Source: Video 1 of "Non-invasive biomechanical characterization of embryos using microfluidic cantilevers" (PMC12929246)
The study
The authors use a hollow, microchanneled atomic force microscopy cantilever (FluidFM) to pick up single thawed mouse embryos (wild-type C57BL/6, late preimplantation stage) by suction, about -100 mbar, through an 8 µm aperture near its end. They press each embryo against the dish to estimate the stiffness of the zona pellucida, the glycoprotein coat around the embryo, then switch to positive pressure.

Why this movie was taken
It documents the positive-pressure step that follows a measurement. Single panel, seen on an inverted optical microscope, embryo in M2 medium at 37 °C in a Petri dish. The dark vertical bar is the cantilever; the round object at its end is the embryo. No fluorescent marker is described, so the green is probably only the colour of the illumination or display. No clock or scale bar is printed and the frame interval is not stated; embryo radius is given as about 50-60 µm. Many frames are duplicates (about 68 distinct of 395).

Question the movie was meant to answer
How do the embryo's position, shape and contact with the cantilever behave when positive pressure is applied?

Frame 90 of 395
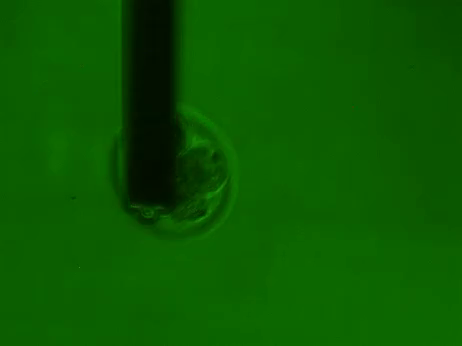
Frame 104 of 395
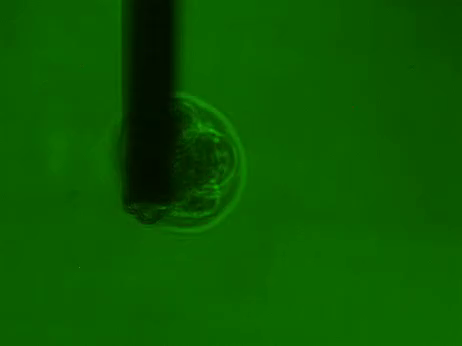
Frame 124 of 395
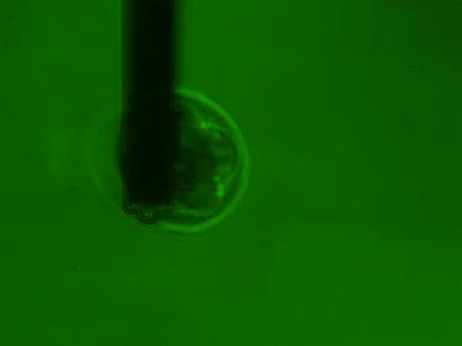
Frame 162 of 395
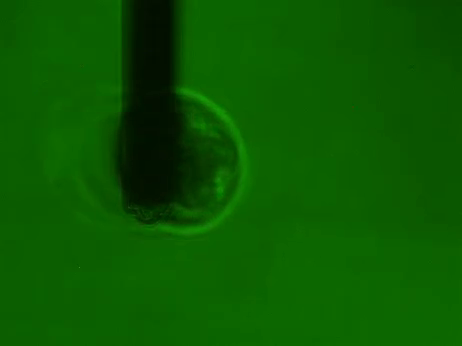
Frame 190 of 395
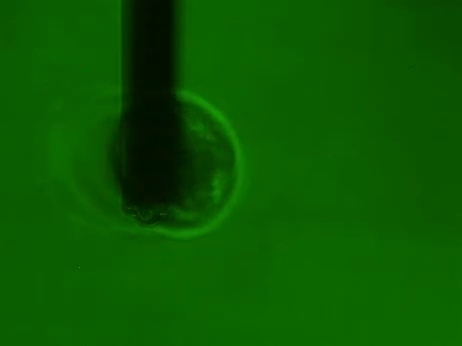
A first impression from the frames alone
One-sided expansion while the opposite rim stands nearly still: possible inflation beneath or outside the coat. Seen: the faint arc emerges and moves outward by tens of micrometres (about 30 µm in the notes) while the exposed rim moves only a few micrometres, and the arc then holds its place. Known: the zona is an elastic, permeable mesh, and medium injected through an opened zona can enlarge the perivitelline space. Inference: outflow could have entered through an unseen breach or weakened patch under the cantilever, inflating the coat until pressure balanced leakage. Other possibilities are flattening between cantilever and dish, opening of a fluid cavity among the cells, or defocus of a tilted embryo. Growth followed by a plateau is what filling against an elastic, leaky wall would look like, but it does not prove filling.

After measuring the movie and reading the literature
One-sided widening of embryo outline, probably a focus effect
As one mouse embryo is being released from a suction probe, a faint outline on one side moves out by about 25-35 micrometres while the other side barely moves, and a simple light model shows that a round, unswollen embryo sinking out of focus under slanted light could look the same.

This concerns one embryo in one movie. There is no pressure record, dye, focal stack or zero-pressure control, so the cause is untested; what follows separates what is seen from what is inferred.

Seen. Under positive pressure the embryo is pushed up and to the right (frames 64-104). A faint arc then emerges on the left of the cantilever and travels from x = 99 at frame 118 to 67 at frame 201, about 24-27 µm, while the opposite rim moves 5-6 µm. A circle fitted to that rim keeps a radius of 70-72 px, against 66-69 px before. The circle correctly predicts the left rim at frame 82, but falls 43 px short of the arc at frame 201. The outline is 30% wider. Afterwards both sides drift left 12 px at constant width, so the arc does not quite hold its place.

Also seen: the embryo is going out of focus. Interior sharpness falls with the widening and levels off with it (r = -0.98 for width), although frame-to-frame changes are only weakly linked (r = 0.51, p = 0.06). The cantilever's edges keep their position and blur, so the embryo moved, not the objective, and flattening by probe travel is unlikely.

Inferred. A ray-traced round sphere sinking beneath a fixed bar reproduces the main numbers if the light is slanted about 9 degrees: between 20 and 120 µm below focus its left rim moves 34 µm outward, its right rim 2 µm, and it looks 31% wider. No swelling is required. This shows sufficiency, not proof: slant, aperture and depth were guessed after seeing the movie; upright light, a wider aperture and the opposite slant failed; and the faint double contour on the left is not reproduced.

The inflation reading is therefore not supported. Growth and plateau also follow focus; no breach or jet is visible; the exposed coat does not enlarge beyond optical broadening. It is not excluded, since injected medium does widen the space under a laser-opened zona (PMC8967278, opened).

The paper does not report the arc in its text, Figs 1-3 or S1-S3. Its Fig. S2d, 'Immediately after release', resembles frames 90-101, before the arc appears. At the end of the movie the embryo still overlaps the cantilever, so this film alone does not show the free floating that the text describes.

Decisive test: a focal stack after release, with the illumination angle measured, and the same movement at zero pressure.

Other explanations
1. Real one-sided inflation by outflow, about 0.12. For: +30% width then plateau; injected medium is known to widen this space. Against: exposed coat does not enlarge beyond its optical broadening; no breach or jet seen; focus changes in step; an undeformed sphere suffices in the model.
2. Rolling of a non-round coat or eccentric cell mass, about 0.1. For: gap already on the left at frames 66-82; embryo is displaced. Against: outline is near-circular before release. Not modelled.
3. Herniated material, film or droplet outside the coat, about 0.07. For: arc lies outside the original circle; material visible at the cantilever end from about frame 90. Against: no neck or opening resolved; lower boundary nearly continuous.
4. Flattening between cantilever and dish, about 0.03. Against: +30% width needs tens of µm of probe travel (inference), yet cantilever blur is fixed.
5. Objective refocus, blastocoel opening or codec artefact, about 0.03 together. Against: fixed cantilever blur; large separate blastomeres, no cavity; coherent motion across rows 160-210. A stationary smudge at x~55 contaminates rows 130-170.

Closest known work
PMC8967278 (opened at passages): medium injected through a laser-made zona opening enlarges the perivitelline space. Same: fluid and a wider space. Differs: deliberate opening; here no opening is seen.
PMC12929246 (source, opened): same movie, reports intact release only.
PMC13025827 (abstract only): herniation through a drilled zona.
PMC6057332 (abstract only): FluidFM review.
What is left as new: only the unreported one-sided contour itself in one embryo, probably optical.

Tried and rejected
First rim fits locked onto cells; replaced by a check, which failed on frame 1. The arc tracker in a check held the cantilever edge before about frame 179, so its early widths and exponential fit are not used. The dark-body edge jumped between features. A suspected concave notch was a pixel or two, not claimed. Upright-light, wide-aperture and opposite-slant models did not reproduce the arc. A slant of 0.2 also spreads the rims but moves the right rim further (49 to 43 µm at 120 µm depth). My earlier statement that defocus alone was insufficient held only for upright light and is withdrawn.

